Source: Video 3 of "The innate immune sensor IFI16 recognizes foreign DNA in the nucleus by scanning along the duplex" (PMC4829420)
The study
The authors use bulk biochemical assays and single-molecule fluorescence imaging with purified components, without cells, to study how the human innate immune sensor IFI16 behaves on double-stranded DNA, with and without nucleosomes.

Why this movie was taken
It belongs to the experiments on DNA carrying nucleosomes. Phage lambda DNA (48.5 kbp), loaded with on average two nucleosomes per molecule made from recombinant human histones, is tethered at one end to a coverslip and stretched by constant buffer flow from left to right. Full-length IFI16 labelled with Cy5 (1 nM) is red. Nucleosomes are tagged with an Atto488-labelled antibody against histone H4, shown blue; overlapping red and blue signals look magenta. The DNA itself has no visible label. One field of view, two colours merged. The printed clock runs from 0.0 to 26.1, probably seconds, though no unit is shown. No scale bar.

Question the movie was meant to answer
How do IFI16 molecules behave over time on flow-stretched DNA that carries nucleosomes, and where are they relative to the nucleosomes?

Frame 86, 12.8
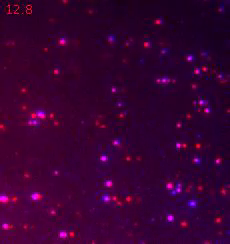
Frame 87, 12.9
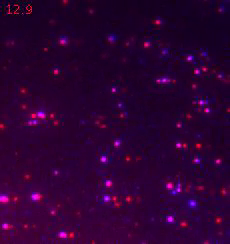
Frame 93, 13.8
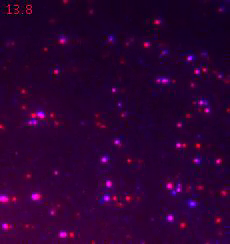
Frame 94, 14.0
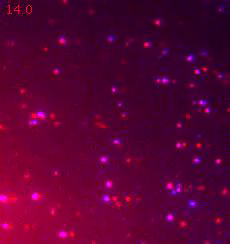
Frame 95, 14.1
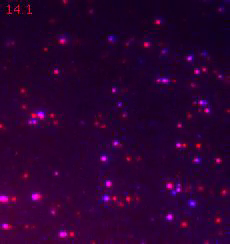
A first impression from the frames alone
An IFI16 spot slows at an H4 mark, then emerges beyond it and runs on downstream. Frames: the Cy5 spot approaches from about 10.8, creeps while overlapping the H4 signal to about 15.4, lies beyond it by 15.7, then moves about twice as fast or more while the H4 signal stays put. If one DNA carries both, the nucleosome delayed IFI16 without stopping it, by hopping, strand transfer or passage over a partly unwrapped nucleosome. That would be an exception to a simple barrier. The path runs about a quarter of a spot width to one side of the H4 signal, so a neighbouring DNA is an equally serious explanation.

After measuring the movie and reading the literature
IFI16 spot drifts slowly past an H4 mark
One IFI16 spot really moves slowly near a histone signal and then runs on downstream, but its path lies to one side of that signal and similar slow spells occur without nucleosomes, so the movie does not show that it crossed one.

The decisive test, staining the DNA to see whether spot and mark share a molecule, cannot be run from this file. What follows rests on one event.

IFI16 is thought to slide along DNA until nucleosomes stop it; the authors call it unable to overcome the octamers. The first reader saw a spot slow at a histone H4 signal and then go on.

Seen: the spot travels from x=118 to 162 along y=115 while the H4 signal stays near (125, 113). It moves at 0.22 px per frame to frame 104 and 0.49 afterwards. The description is right.

Untested: that the signal is a nucleosome on the same DNA and caused the delay. Several measurements weaken this. The slow phase starts about 7 px upstream, and a dim spot the reader missed hovers 4-7 px upstream until frame 73 before an abrupt brightening. The spot slows again, to 0.25, well past the mark. A window this slow appears somewhere in about 10% of simulated tracks. After registration the path is 1.5 px off the mark, matched by only 1 of 34 colocalised spots. A mark this strong lies within 2-3 px of 14-21% of random tracks. On bare DNA, 4 of 4 downstream tracks in Video 2 had comparable slow spells, although that movie used 3 nM IFI16 and holds other molecules. In the one on-axis arrival I found, the spot reached an H4 mark and red signal stayed there to the end.

Against my reading: the slowest stretch does overlap the mark, and had that moment been named beforehand the chance would be about 1%. The mark is faint and touches compression-block edges, and an estimate from faint red at the mark gives 1.2 px, so the offset may be overstated. If the dim upstream spot is the same molecule, simple drift does not explain its long stay.

The paper does not describe a passage. Figure 4C contains long runs on nucleosomal DNA and Figure 4A faint specks beyond one H4 line; neither is scored as crossing. Msh2-Msh3 crosses nucleosomes in 53 of 115 collisions, so bypass as such is known; for IFI16 I found no report.

Conclusion: one IFI16 spot passed beside one H4 mark, most likely on a different DNA, with a slow spell of a kind seen elsewhere. A genuine crossing is possible at about one in six.

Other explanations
1. Delay and passage of a nucleosome on the same DNA, about 17%. For: slowest stretch overlaps the mark, 2.2-fold faster beyond, mark unchanged. Against: lateral offset; slowing starts about 7 px upstream; equal slowing elsewhere; the single on-axis arrival stayed; the paper says IFI16 is unable to overcome octamers.
2. Same line, but the H4 signal is not an intact nucleosome (stuck antibody or partial histone complex), about 10%. For: weak, static mark. Against: authors report antibody specificity for nucleosomal DNA; same offset problem. Jitter (0.38 px) does not differ clearly from other weak marks.
3. Two IFI16 molecules, one arriving and another leaving, about 8%. For: brightness jump at frame 74, faint red at the mark throughout. Against: one continuous track through the mark from frame 74, no bright red left behind.
Compression as the cause of the motion itself is rejected: the track is present in red and luma.

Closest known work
Nearest: PMC4742970 (opened, passages): Msh2-Msh3 crosses nucleosomes in 46% of collisions (53/115) and transfers between DNAs about 1 um apart; Msh2-Msh6 is largely blocked. Different protein, tethered both ends, no flow in bypass assay as far as read. 
PMC4829420 (source, opened): IFI16 blocked by nucleosomes. 
PMC9365391 (opened, passages): SWR1 confined by nucleosomes, 3 of 106 encounters with dCas9 showed bypass. 
PMC10085679, PMC10693601 (abstract openings only): AIM2-like receptor assembly on DNA. 
Left as new, only if real: IFI16 itself crossing a nucleosome, from one uncertain event. Two IFI16-nucleosome searches found no such report.

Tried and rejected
Could not be run: DNA staining of this field, bead registration, known nucleosome sites. Same-DNA test by jitter: uninformative. Molecule exchange from brightness: reversible changes, undecided. First registration estimate (MAD 0.41 px, all spots) was replaced by a filtered field-wide fit (SD 0.21 px for 32 of 34 spots), which reduces the corrected offset from 1.6 to 1.5 px but also the scatter. A fifth Video 2 track had no net downstream drift and is not counted. Video 2 tracks were chosen by eye and can jump between nearby spots. Pixel size is not stated in the text read, so distances are in pixels.

